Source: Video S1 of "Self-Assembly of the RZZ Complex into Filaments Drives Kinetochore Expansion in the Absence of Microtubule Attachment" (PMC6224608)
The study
The authors examine the Rod-Zw10-Zwilch (RZZ) complex, a component of the outer kinetochore (the chromosome structure that binds spindle microtubules), using human cells, C. elegans early embryos and purified proteins.

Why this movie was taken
It follows the RZZ subunit ROD-1 live through the first embryonic divisions. The C. elegans embryo carries GFP fused to ROD-1 at its own genomic locus (CRISPR/Cas9); no drug treatment is stated for it. There is one greyscale panel, and brightness reports GFP::ROD-1; chromosomes, membranes and microtubules are not labelled. The methods describe spinning disk confocal stacks of 12 planes 1 µm apart at 20°C; whether the movie is a projection is not stated. The movie starts at anaphase of the one-cell embryo and ends at the 16-cell stage. Frames are 20 s apart, playback is 6 frames per second, and no clock is printed. Scale bar 5 µm.

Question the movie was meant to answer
Where is GFP::ROD-1 in the cells of the early embryo, and does its distribution or appearance change over the cell cycle and from one division to the next?

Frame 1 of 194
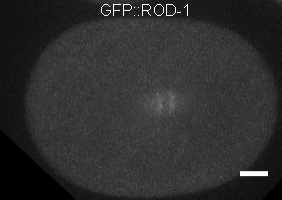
The one-cell *C. elegans* embryo is in early anaphase, and its GFP::ROD-1 lies in two parallel bars about 2 µm apart, as expected for two sister chromatid sets just beginning to separate. Worm chromosomes are holocentric, with kinetochores running along their whole length, so kinetochore protein on an aligned set appears as a continuous line rather than paired dots.

ROD-1 works with ZW10 and Zwilch. From other work, this complex joins the outer kinetochore in early mitosis, recruits Spindly and dynein to help capture microtubules, and supports spindle checkpoint signalling. In animal cells it can also help unattached kinetochores expand into a larger fibrous corona. Once microtubules attach, dynein carries it off toward the spindle poles.

Here the bars are only modestly brighter than the cytoplasm, so much of the ROD-1 is probably in a soluble pool that fills the cell. A faint haze flanks the bars on their poleward sides, perhaps ROD-1 on spindle microtubules, though out-of-focus light could contribute. The spindle midzone sits slightly off the cell's centre, consistent with the posterior displacement that makes this division unequal.

The coming divisions will test whether ROD-1 cycles between these pools, and whether it takes the same form in each cycle.

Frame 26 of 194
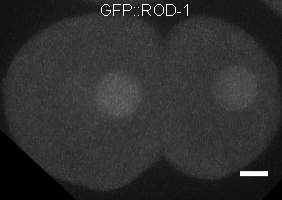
The first division is complete, and both daughters, the larger anterior AB and the smaller posterior P1, are now concentrating ROD-1 inside their nuclei. The kinetochore bars were already lost 20 s into the interval, when only a faint haze stretched along the spindle axis, and that haze faded before the furrow cut in at about 80 s. ROD-1 therefore leaves chromosomes during anaphase, ahead of cytokinesis. That fits falling Cdk1 activity and outer-kinetochore disassembly, though dynein-driven removal could also contribute.

For the next several minutes ROD-1 was mostly diffuse. Nuclear enrichment was faint by about 7 min and clear by 8 min 20 s, when round, sharp-edged nuclei about 8 µm across stand out, AB's a little brighter. Import therefore seems to outpace export late in this short cycle, with the envelopes still closed enough to hold the protein. This would place ROD-1 beside chromosomes before kinetochores assemble. No kinetochore lines or chromosome-like texture are visible yet, so loading may begin before prophase. AB's small lead could reflect its earlier cell cycle, but import rate or focal depth could also produce it.

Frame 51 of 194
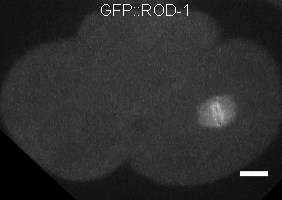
ROD-1 has moved from the nuclei onto kinetochores, and AB leads P1. Speckles appeared in AB's nucleus by 12 min 40 s and were bright lines 20 s later. By 14 min these had crowded into one compact mass, as chromosomes gathering on a plate would, while P1's nucleus was only starting to speckle. AB's mass dimmed to a short haze and was gone by 15 min 20 s, and AB has now divided. P1 meanwhile formed short, curved, very bright rods, as expected for condensed holocentric chromosomes that are still unaligned.

P1 is now in metaphase or very early anaphase. Its two lines lie about 1 µm apart, consistent with sister kinetochores facing opposite poles, and they are dimmer than the rods while a haze fills the spindle region. Dynein stripping ROD-1 poleward after attachment would explain this, though retention of soluble protein around the spindle could add to the haze.

Nuclear enrichment preceded visible kinetochores by over 4 min, so it probably began before prophase. P1's nucleus came to exceed AB's brightness, yet P1 assembled kinetochores later, so nuclear ROD-1 level does not time mitotic entry.

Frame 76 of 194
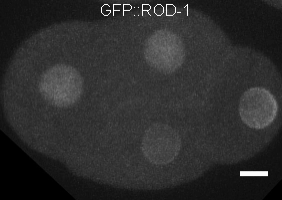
P1 has divided into EMS and the posterior germline precursor P2, and ROD-1 is refilling the nuclei of all four cells (ABa, ABp, EMS and P2). P1's kinetochore and spindle signal was gone by 18 min, before its furrow had visibly separated the daughters, so ROD-1 release again precedes cytokinesis. The protein then stayed mostly diffuse for a few minutes, probably in the soluble pool.

ABa and ABp clearly enriched ROD-1 by 22 min 20 s, with P2 faint; EMS became distinct last. Yet P2 normally enters mitosis after EMS, so nuclear loading is not simply a clock for mitotic entry. Differences in import, export or retention could contribute, as could focal depth.

P2 also has a bright nuclear rim, with a weaker one in EMS, suggesting ROD-1 associates with the envelope, perhaps at nuclear pores. What holds it there, and whether it sits inside or outside, is unresolved. No kinetochore lines have formed yet.

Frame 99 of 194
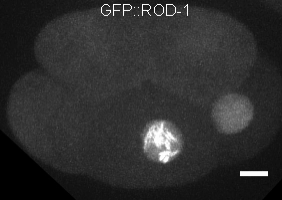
ABa and ABp have run through mitosis almost together, and EMS is now loading ROD-1 into brighter structures than either AB sister did. Both AB sisters had threads by 27 min 40 s and dense tangles a minute later; by 30 min only faint spindle-like haze remained, and by 31 min 20 s daughters were separating. This repeats stripping or release before cytokinesis.

EMS's nucleus brightened steadily and became speckled by about 31 min. Over the next minute the speckles grew into separate short rods scattered through a still-round, ROD-1-filled nuclear region, and these have now begun to crowd into thick clumps. The sequence resembles P1's, so they are most likely kinetochores along condensed, unattached chromosomes being drawn together. Their extra brightness fits the larger nuclear pool EMS had built up, about twice that of the AB sisters before their threads appeared. ROD-1 assembling beyond the chromosomes is not excluded without a chromosome marker, but no strand here spans the nucleus or projects from it.

P2 remains without threads, confirming that it trails EMS despite earlier nuclear loading. Its rim faded as its interior became even, consistent with rim protein moving inward or new import masking it.

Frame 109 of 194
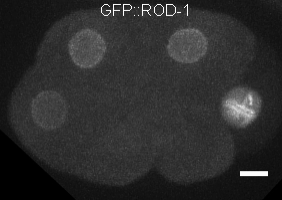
EMS has emptied its ROD-1 structures in under two minutes and is dividing into MS and E, while P2 is now building its own. By 33 min EMS's rods had gathered into a compact bundle lying across the future division axis, as expected for chromosomes aligning on a plate. The bundle resolved into a few dim parallel lines by 34 min, leaving only an elongated haze along the axis 20 s later, before the furrow cut in. Dynein stripping and mitotic-exit release could both contribute. Nothing projected beyond the bundle and no piece was left behind, which fits kinetochore-bound ROD-1 rather than free filaments.

P2 formed fine threads by 34 min 20 s and now has straight strands, one band spanning about 5–6 µm of its roughly 7 µm nuclear region. That is long for one condensed chromosome, so several kinetochores lying end to end is the simpler reading, though a filament is not excluded.

Three visible AB daughters' nuclei are refilling, with faint rims, so rim association is not peculiar to P2 and EMS.

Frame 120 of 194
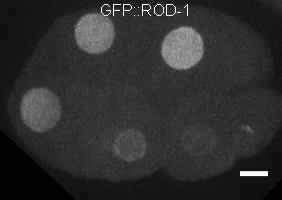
P2 has aligned its chromosomes and cleared ROD-1 from them, and appears to be dividing into C and the germline precursor P3. By 36 min 40 s its strands lay in near-parallel bright lines across the coming division axis, so the long band seen earlier was drawn into the plate as kinetochores would be. They had dimmed by 37 min 20 s, and only an axial haze remained at 38 min, consistent with dynein stripping plus mitotic-exit release.

One compact spot persists from the haze's P3-side end and is now a short streak. It could be dynein-delivered ROD-1 at the spindle pole, perhaps on a flattened centrosome, or a surviving assembly; no pole marker decides this.

The visible AB daughters' nuclei brightened steadily. Their rims peaked first, then were matched by the interior, repeating P2's sequence and fitting inward movement or masking. MS is refilling ahead of E: its nucleus emerged about 4 min after EMS's haze faded.

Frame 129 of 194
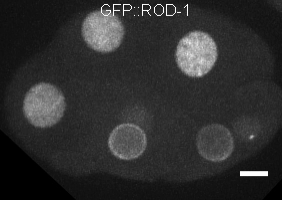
The nuclei of the visible AB daughters are still accumulating ROD-1, and the most posterior one is probably starting to build kinetochores. Its even filling became coarser over the last minute and now holds bright patches and darker gaps, the state that preceded threads in earlier divisions; its sisters remain more uniform.

MS and E repeat the rim stage. MS's rim sharpened by 40 min, with E following more faintly, while both interiors filled and the nuclei enlarged to nearly 7 µm. A rim before strong interior filling now looks like a general step of ROD-1's nuclear return, consistent with envelope or pore association.

In the presumptive P3, the streak contracted within about a minute to a bright dot and has not dispersed. A faint haze emerged beside it, perhaps a refilling nucleus out of focus. Persistence well after the spindle haze faded favours a durable ROD-1 assembly over brief pole delivery, although attachment to a centrosome remains possible. A second haze near MS may be another out-of-focus nucleus.

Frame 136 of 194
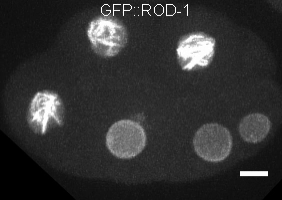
All three visible AB daughters are now massing ROD-1 into filament-like structures, starting in the most posterior cell. There, patches at 43 min became a spray of strands within 20 s and thick bundles by 44 min, when its sisters also held networks. The surrounding nuclear signal then fell and the round outlines shrank or became angular, consistent with soluble ROD-1 joining the structures and escaping as envelopes permeabilise.

Some straight strands span roughly 6 µm, most of a nucleus, and others fan from a shared base. That is hard to explain by condensed chromosomes alone, so ROD-1 is probably self-assembling into filaments, perhaps nucleated at kinetochores. High nuclear concentration plus mitotic kinase activity could trigger this.

MS and E are still filling, their interiors catching up with their rims. P3's nucleus has sharpened at about 6 µm. The dot it inherited moved to the nuclear edge, dwindled and was lost by about 44 min 40 s, some 6 min after P2's spindle haze faded, through erosion or by leaving focus.

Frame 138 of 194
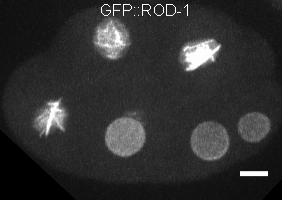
The three visible AB daughters are reorganising their ROD-1 networks as they move through mitosis, probably as microtubules gain access to kinetochores and filaments. Within 40 s the most posterior cell drew its mesh into a dense oblique bundle, and the most anterior lost much of its peripheral mesh, keeping a straight central strand and side spikes. Both main strands are roughly 7 µm long, and in both cells sharp tips now project past the shrinking surrounding haze. Alignment on a plate could explain the bundling, but not well the spikes at several angles, which strengthens the case for stiff ROD-1 filaments.

The third cell's network has dimmed, with a few bright strands inside a grainy haze that is still round. ROD-1 is probably being stripped or released there while much of it remains confined, though rotation or focus could contribute. Its outline has changed less than in the other two cells, consistent with its slightly later start.

MS's rim has now merged with its interior, E's is fading, and neither has threads.

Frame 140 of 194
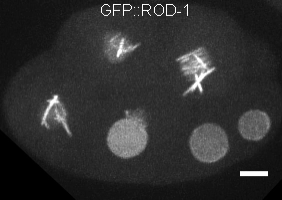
The three visible AB daughters are sorting ROD-1 into a chromosome-region pool and stiff filaments lying partly outside it. In the most posterior cell, the dense bundle loosened and faded within 40 s, leaving a hazy patch of fine parallel streaks crossed by one bright bar. The streaks probably mark the last ROD-1 on aligned chromosomes, with thin filaments mixed in; the bar runs into a neighbouring cluster and is more likely a filament. That cluster is built on a separate straight rod about 7–8 µm long, crossed by a shorter one, and sits beside the patch. Its position is hard to explain by aligned chromosomes, so this is the strongest evidence yet for ROD-1 filaments detached from kinetochores.

In the most anterior cell, two long arms diverge from a shared end around a shrinking haze; microtubule forces may have pushed or pulled them apart. The third cell's round haze is shrinking only now, baring similar rods.

A hazy patch beside MS brightened and gained a spike, possibly the fourth AB daughter. MS, E and P3 remain filled and thread-free, so assembly still follows each cell's own cycle.

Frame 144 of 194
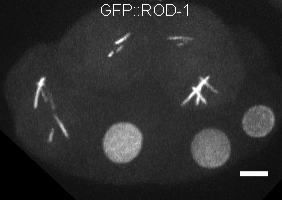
The three visible AB daughters have lost their chromosome- and spindle-region ROD-1 but kept filaments, so the two populations differ in stability. In the most posterior cell, the streaked haze was nearly gone within 40 s, while a bright branched cluster and a separate thin rod remained on either side of it and moved from about 5 to 10 µm apart. Anaphase spindle movement probably pulled them toward opposite poles, perhaps through dynein. No pole or chromosome marker confirms this here, but in companion embryos with labelled histone such rods also lie on the poleward sides of separating chromosome sets.

The most anterior cell's two arms also came apart. The third cell's haze cleared, leaving one bright rod and shorter pieces, so filaments may break or dissolve unevenly. The presumed fourth AB daughter's haze also disappeared, through clearance or focus.

MS, E and P3 remain filled and thread-free.

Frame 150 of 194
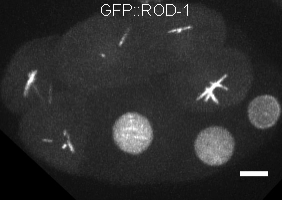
The dividing AB daughters are passing ROD-1 filaments to their own daughters, while MS starts a new round of assembly. New cell borders now separate the filament groups in the most anterior and most posterior cells, and the groups have moved to about 12–13 µm apart. This supports the idea that the anaphase spindle sorted them.

The filaments have outlasted chromosome-region ROD-1 by at least 2 min, but not equally. The thick branched cluster is barely reduced, while thin strands in the anterior cell faded and one fragment in the third cell shrank to a dot. Slow loss of subunits as mitotic kinase activity falls could explain this, with bundling protecting thick filaments, though some pieces may have left focus.

MS's nucleus turned mottled, gained a bright spot at 49 min 20 s and holds several fine strands 20 s later. Its outline is still round and ROD-1-filled, so assembly begins before the nuclear pool disperses. E, which refilled later, has no threads, and P3's nucleus still has a faint rim.

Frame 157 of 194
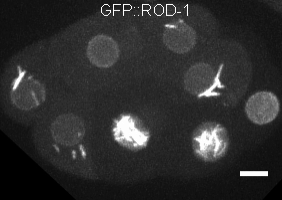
MS and E are converting their nuclear ROD-1 into filament-like networks, E about a minute behind. MS's fine strands filled its nucleus by 50 min 40 s, then thickened and pulled into a dense mass by 52 min as the round outline became irregular, probably from envelope permeabilisation and microtubule contact. E began differently: a few bright foci at its nuclear edge at 50 min 20 s lengthened inward and became thick, branching bundles within a minute. That fits nucleation at a few sites followed by rapid growth and bundling, perhaps from peripheral kinetochores or the envelope.

Meanwhile, five AB granddaughters' nuclei are refilling, mostly beside their inherited filaments, which were apparently left outside the re-formed envelopes. One thin strand overlaps the most anterior nucleus, either inside or above it. The branched cluster persists over 4 min after the chromosome-region signal cleared, while thinner pieces shorten or vanish, so filaments can outlast mitosis but slowly erode. P3's interior is catching up with its rim, without threads.

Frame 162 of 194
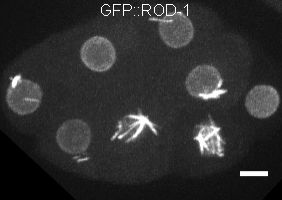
MS and E have spent most of their nuclear ROD-1 and are now reshaping what it built. MS's dense mass opened over about a minute into a fan of stiff bundles, up to 6–7 µm long, meeting at one focus as the surrounding haze vanished. Dynein could be gathering filaments toward a spindle pole, or bundles may share a nucleation site; without a pole marker this is open. A plate of aligned chromosomes would not radiate this way, which supports filaments again. E follows about a minute behind: its round haze shrank by 53 min, leaving a compact cage of crossing rods with projecting tips.

The AB granddaughters' nuclei keep refilling, with rims now clear, while inherited filaments persist but regroup. The branched cluster drew against its nucleus as one arm shortened, through erosion or tilting, and the anterior one compacted. The thin anterior strand has stayed within its moving nucleus's outline, making enclosure more likely. P3's rim has merged with its interior, still without threads.

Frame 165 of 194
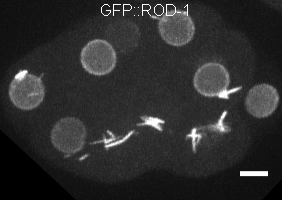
MS and E are splitting their ROD-1 filaments into two groups each, as the AB cells did, probably because their spindles are pulling attached bundles apart. MS's fan divided within about 40 s. A compact cluster near the former focus now lies on the E side, about 7 µm from a looser group with a gently curved rod, so long bundles can apparently bend under load. The bundles drawn away must have broken or slid free of that focus, while the pieces that stayed could be held at one spindle pole.

E's cage opened into cross- and Y-shaped groups about 5 µm apart, while the chromosome-region haze between them shrank to a faint band threaded by thin strands. The band is probably the last kinetochore or spindle ROD-1 being stripped, and the strands are probably filaments still linking the two groups. The filaments survive this clearance again. No new cell borders are clear within either cell.

The AB granddaughters' rims are sharpening, while the strand within the most anterior nucleus has shortened and dimmed, through erosion or tilting. P3 remains filled and thread-free.

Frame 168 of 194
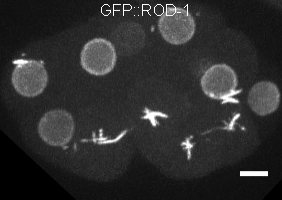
E has stripped the last chromosome-region haze and is pulling its filament groups apart, from about 5 to 9 µm in one minute. As the haze cleared, two thin strands were left bridging the groups. They came away from one group within about 40 s, and one now trails from the other with a free end, as expected if bundles joined by thin links are dragged apart by anaphase forces and the links break or slip.

MS's groups are separating more slowly, from about 8 to 9.5 µm. The cleft beside them deepened, probably at the MS–E border, though an MS furrow is not excluded.

Among the AB granddaughters, thin pieces are eroding: the strand within the most anterior nucleus is gone, and the filament by another nucleus is now a dot, though tilting could contribute. Thick clusters persist but reorient, the posterior one opening its arms. P3 is still thread-free.

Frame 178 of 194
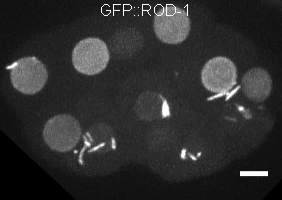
MS has finished mitosis and its two presumptive daughters are rebuilding ROD-1-filled nuclei, while the inherited filaments break up outside that pool. Both nuclei emerged faintly by about 58 min and are clear now, some 5 min after MS's chromosome-region haze vanished, similar to the delay before EMS's daughters refilled. Filaments lie at the nuclear edges, although one rod overlaps the anterior nucleus and could be inside or above it. E has furrowed between its two filament groups, so each future daughter inherits one.

MS's anterior group came apart: its curved rod kinked within 40 s, then separated into two straight pieces. The posterior group compacted into a wedge against its nucleus. E's groups have fragmented or dimmed, and the trailing strand is now a faint remnant. Beside the posterior AB granddaughter, the branched cluster became two rods lying nearly end to end. Junctions between filaments therefore seem weaker than the filaments themselves, perhaps loosened by falling kinase activity, although tilting contributes.

Most AB granddaughter rims have merged with bright interiors, without threads; P3 is also thread-free.

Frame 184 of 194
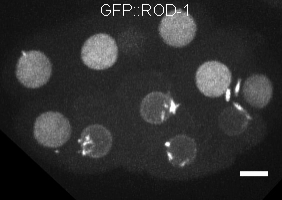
E has now also left mitosis, and its two presumptive daughters are rebuilding ROD-1-containing nuclei. The anterior one emerged first, at about 59 min, and its sister followed within a minute, roughly 4 min after E's chromosome-region haze cleared, repeating the delay seen in MS. A rim marks the anterior sister by 61 min and is fainter in the other. The MS daughters' rims sharpened meanwhile, so rim-first return probably holds across these sisters and again fits association with re-formed pores.

Their inherited filaments are eroding in early interphase. The anterior MS daughter's rods broke into a knot of short pieces within about a minute, and E's trailing strand disappeared. The posterior MS wedge splayed, leaving pieces overlapping the nucleus, either enclosed or above it. Thicker rods last longer: the two beside the posterior AB granddaughter turned and swung around its nucleus, and their fluctuating length is partly tilting.

The AB granddaughters and P3 hold bright, even ROD-1 without threads. Nuclear accumulation alone is therefore probably insufficient for assembly, and a mitotic signal, such as kinase activity, is likely needed as well.

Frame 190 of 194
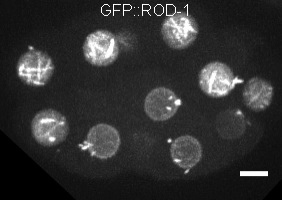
The five in-focus AB granddaughters have switched almost together from even nuclear ROD-1 to thick filaments, about 19 min after their mothers did. The dorsal-side nucleus led with faint streaks at 61 min 40 s; others followed within a minute or so, and bars up to about 4–5 µm long now cross still-round nuclei. Assembly thus again begins before the nuclear pool disperses, fitting a mitotic kinase trigger. In the posterior AB granddaughter, early foci lay beside the inherited rod, so old filaments might seed new ones, but nuclei without adjacent remnants assembled too, so seeding is not required.

The presumptive P3 formed finer strands at the same time. Its nucleus has stayed in view since it appeared in P2's ventral daughter, and its long interval, about 24 min since P2's haze cleared, suits the slow germline lineage. In other work the AB line reaches 16 cells and the P1 line 8 almost simultaneously (PMC10949086), so this timing does not argue against P3.

MS and E daughters keep filling without threads while inherited pieces mostly shrink or compact. The anterior MS knot now lies mostly outside its nucleus, suggesting its earlier overlap was projection or depth rather than enclosure.

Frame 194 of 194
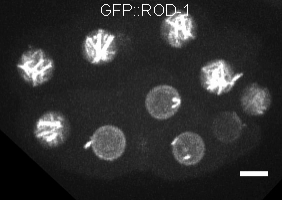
The five in-focus AB granddaughters are packing most of their nuclear ROD-1 into filaments as they advance through mitosis. Within 80 s, separate bars became dense networks while the even signal between them fell and the smooth outlines became ragged, consistent with soluble protein being consumed and envelopes permeabilising. One network now fans from a shared base, as MS's did.

In the posterior AB granddaughter, the inherited rod turned and now appears continuous with the new network, so old and new filaments may join or an old end may seed growth; overlap in depth remains possible.

The presumptive P3's nucleus, dimmer throughout, still has only fine, indistinct strands, fitting concentration dependence, an earlier stage or worse focus. MS and E daughters assemble nothing new, and their remnants only regroup.

Across the movie, ROD-1 repeatedly cycles from nucleus to mitotic structures. These change from kinetochore lines in the first divisions to extensive filaments that outlast mitosis. The nuclear signal reached before assembly rose roughly two- to threefold from AB to its granddaughters in the AB daughter nuclei, so smaller cells may cross a threshold concentration. Yet EMS reached about the level of the anterior AB daughter without making lasting rods, so concentration is probably not the only control.

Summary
ROD-1 moves between a diffuse pool, the nucleus and mitotic structures, each cell following its own cycle. In the one-cell embryo's anaphase (0 min) it forms two faint kinetochore bars, which disappear before the furrow cuts in. It returns to the AB and P1 nuclei by about 8 min and forms kinetochore lines at 13–17 min. ABa and ABp (27–30 min), EMS (31–34 min) and P2 (34–38 min) build brighter rods and strands, align them across the division axis where this can be seen, then clear almost all of them.

From about 43 min the AB daughters, then MS and E from about 49 min, convert nuclear ROD-1 into stiff rods up to 7–8 µm long. Chromosome-region signal still clears in mitosis, probably through dynein stripping and falling kinase activity. The rods instead separate, pass to daughter cells and slowly erode outside most nuclei. AB granddaughters begin new assembly at 61 min 40 s and hold dense networks at the end (64 min 20 s). Nuclear signal before assembly rose about two- to threefold from AB to the AB daughters, so smaller cells may reach a concentration that favours self-assembly.

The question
GFP::ROD-1 is diffuse after division, nuclear later in the cycle, and on kinetochores and probably the spindle in mitosis (frames 1, 26, 51). Its form also changes between divisions. Mitoses up to the four-cell stage show kinetochore-like structures that gather on a plate and clear, apart from one spot left after P2's division (frames 99–129). Later cells make rods extending beyond the chromosome region (frames 136–144) that survive into interphase (frames 150–190). The movie answers clearly that distribution and appearance change. It answers only partly what the structures are, because it has no chromosome or microtubule marker. A companion movie with labelled histone shows such rods lying apart from the chromosomes, poleward of the separating sets and then beside the re-formed nuclei. This movie does not show cause, or whether the GFP tag promotes assembly.

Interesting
1. A nuclear rim usually precedes strong interior filling (frames 76, 129, 165, 184). ROD-1 may bind pores or the envelope during import. The sequence is fairly certain in EMS, P2 and later nuclei, but AB, P1, ABa and ABp filled without a clear rim, and the mechanism is unknown. Test: co-image a nucleoporin, then deplete candidate pore anchors or importins.

2. Filled nuclei wait minutes without threads, then related cells assemble almost together, before the nuclear pool disperses (frames 184–194). EMS also reached nuclear levels like those of the anterior AB daughter without making lasting rods. Concentration may be necessary but a mitotic signal decisive; in human cells, polymerization of the complex needs phosphorylation of ROD by MPS1 (PMC10711656). Confidence is moderate. Test: inhibit or delay Cdk1 and other mitotic kinases, and vary ROD-1 dose or cell size independently.

3. Inherited rods outlast mitosis by minutes, break at junctions, and one appears continuous with a new network (frames 150–194). Thick bundles may resist disassembly, and old ends may seed growth. Persistence is clear; seeding is weakly supported, since other nuclei assembled without adjacent remnants. Test: photoconvert old rods, use FRAP to measure turnover, and image chromosomes and envelope in 3D.

